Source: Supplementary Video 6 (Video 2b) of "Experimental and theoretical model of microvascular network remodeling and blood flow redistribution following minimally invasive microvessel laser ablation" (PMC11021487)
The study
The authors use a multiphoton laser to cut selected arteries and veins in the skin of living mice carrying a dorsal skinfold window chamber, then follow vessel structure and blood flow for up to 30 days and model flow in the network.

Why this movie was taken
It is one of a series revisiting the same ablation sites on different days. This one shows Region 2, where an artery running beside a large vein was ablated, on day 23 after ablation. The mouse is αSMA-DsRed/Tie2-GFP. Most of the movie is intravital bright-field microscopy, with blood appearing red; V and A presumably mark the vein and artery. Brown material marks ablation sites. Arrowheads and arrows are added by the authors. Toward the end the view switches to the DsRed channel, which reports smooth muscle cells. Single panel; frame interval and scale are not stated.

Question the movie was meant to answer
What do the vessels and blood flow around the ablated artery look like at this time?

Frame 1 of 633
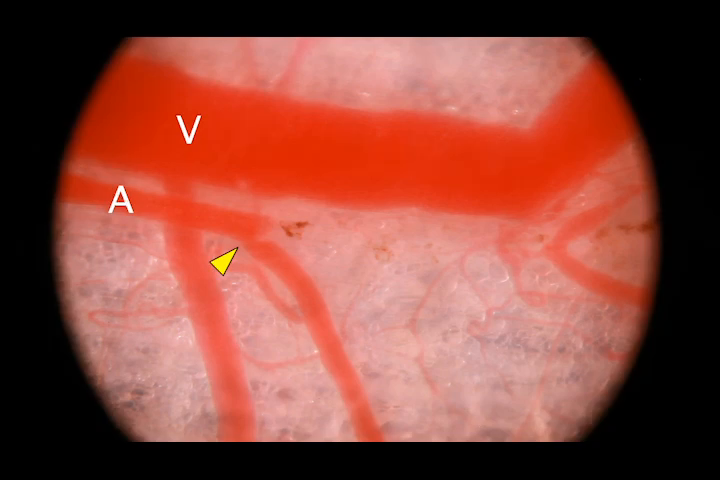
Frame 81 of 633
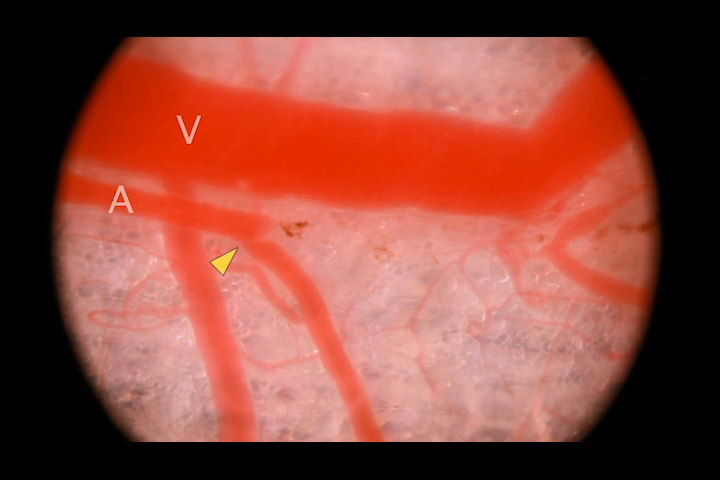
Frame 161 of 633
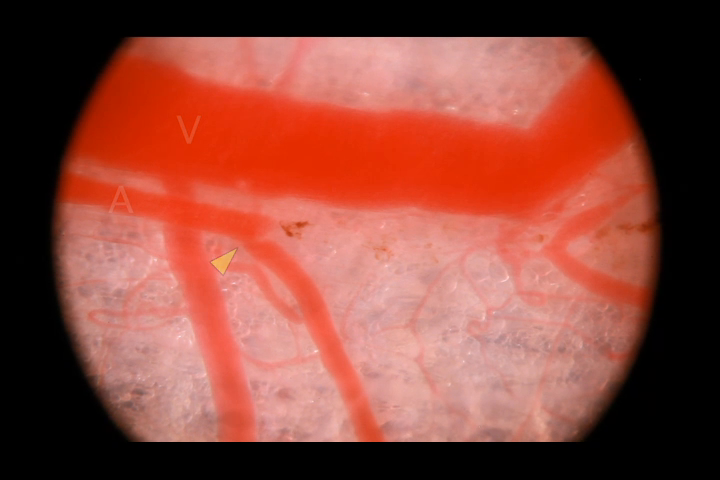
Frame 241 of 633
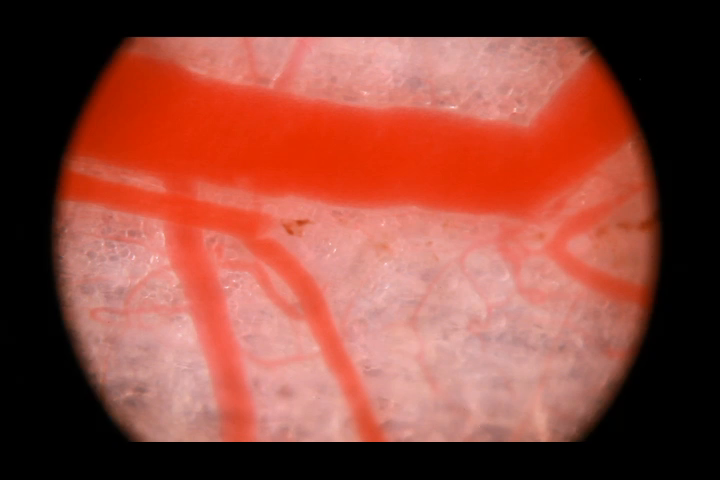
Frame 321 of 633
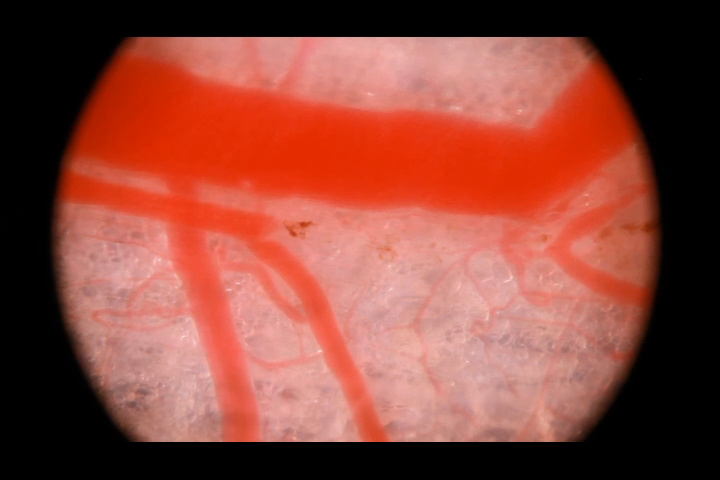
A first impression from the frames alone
Isolated arterial fork fed backward through one arm and drained forward through the other. Seen: both arms hold blood, the apex points at the ablated gap, no trunk joins it, and the notes read cells entering by the arm farther from the vein and leaving by the other. Inference: a former bifurcation has lost its parent, so one daughter has reversed and now supplies its sister through the apex. The opposed flow in two joined arms argues against a dead end. Reversed wall shear in the feeding arm and a sharp turn at the apex would be strong remodelling signals.

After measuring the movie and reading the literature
Cut-off artery fork carries blood around its bend
In one artery fork in one mouse, after lasers cut the parent artery and one branch, blood runs backwards up the uncut branch, turns at the old branching point and leaves along the short remaining stub of the cut branch.

The vessel is a V-shaped artery whose point faces the laser-made gap: one fork in one mouse. The first reader said blood enters by the arm farther from the vein and leaves by the nearer one. The pixels agree. Kymograph streaks slope oppositely. Correlation gives motion away from the apex in the upper arm (+2.5 to +3 px per kept frame) and towards it in the lower arm (-3 to -4), absent in shuffled frames. A path round the bend has one sign in 9 of 9 windows at lags 2-3; the outermost window is weak. A shared smooth-muscle wall is seen by eye in one day-30 frame.

Both directions are read in 4 of 5 clips of this fork. Day 23 is strong in two fields, one day-30 clip is moderate and day 6 is weak. The other day-30 clip, Video 2c, is inconclusive: its upper arm gave no stable sign.

The interpretation needs correction. Figure 1 confirms a normal bifurcation fed from the left, and Figure 7 shows outward flow in both arms before ablation, so the lower arm has reversed. But the upper arm is no intact sister. It was cut again at Region 3. On day 23 it thins at the scar, and the artery beyond flows back towards the scar in the one clip measured. The reversed arm therefore probably supplies a stub emptying into scar microvessels. That outlet is inferred: its direction was not resolved, and the paper reports that small vessels re-established Region 3 flow by day 30. The feeding source, the drain and any shear-driven remodelling are untested.

The paper largely has this. Its Video 3 captions report reversed flow in the lower artery, and on day 30 outflow from the cut ends into capillaries. The turn at the apex is not stated in the passages read but follows from them. The nearest other paper opened, PMC6118158, describes reversal in femoral-ligation collaterals, not in such a fork.

What remains is small. The authors' model gives the parent and both fork arms zero flow, while the movies show the arms perfused. This may only reflect an acute-state model. Figures 4, 6 and 8, Supplementary Information 2 and 3 and Video 3b were not opened. The observation is real in this one fork, and mostly reported and expected.

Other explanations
1. Arms overlap without joining: against, same-sign motion in 9 of 9 path windows at lags 2-3 and the apparent shared wall. About 3%.
2. A hidden trunk feeds the apex: against, lower-arm flow runs into the apex. Small capillaries touch the apex on day 30, and their direction was not resolved, so a minor contribution is open. As main source about 4%.
3. Flow already ran this way before ablation: against, Fig. 7a arrows and text. No movie tests it. About 4%. The modelled lower-daughter flow was small (4 against 72), so little pressure change was needed.
4. A vein pair: against, Fig. 1 anatomy and the authors' A label. About 1%.
5. Temporal aliasing: against, continuous streaks and the same sign in 3c with every frame kept at 2-3 px per frame. The large steps on days 6 and 30 could be less safe. About 2% for day 23.
6. The sister's territory is re-supplied through the scar: against on day 23, because the distal artery flows towards the scar (1 of 1) and the 3c caption says the capillaries do not appear to connect the ends. For, the text and Fig. 5 on reconnection. About 20%, higher by day 30.

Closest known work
Nearest: PMC11021487 (source, opened). Same fork; reports lower-arm reversal and outflow from cut ends. Left as new: only the explicit, measured continuity round the apex, and the mismatch with zero flow in its model.
PMC6118158 (opened): after mouse femoral ligation, some collateral segments reverse flow and show amplified arteriogenesis. Same: reversal after arterial interruption. Differs: hindlimb collaterals, no doubly cut fork or stub outflow.
PMC9385041 (abstract only): penetrating-arteriole occlusion in rat brain with distant hypoxia; the abstract text seen describes no fork reversal.
Five searches found no identical fork; this is a limited search. In one daughter and out the other when the parent is blocked is standard network haemodynamics (established knowledge, not tested by a paper here).

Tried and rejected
- Day-30 lower arm in 3d: first estimate crossed the 'A' label and gave -13, +0.5, +1.67; redone clear of the label, where the later distal section is still scattered (-9, -3.5, -14).
- Video 2c: upper-arm direction not established; counted as inconclusive, not as a repeat.
- Outlet vessels in 3c and 3d, the thin link, the capillary-to-vein path and capillaries left of the apex: zero-shift or mixed signs. This is not evidence of no flow, because the method succeeded only in larger vessels.
- A check returned nothing; rerun as a check.
- Flow balance between the arms was not attempted.

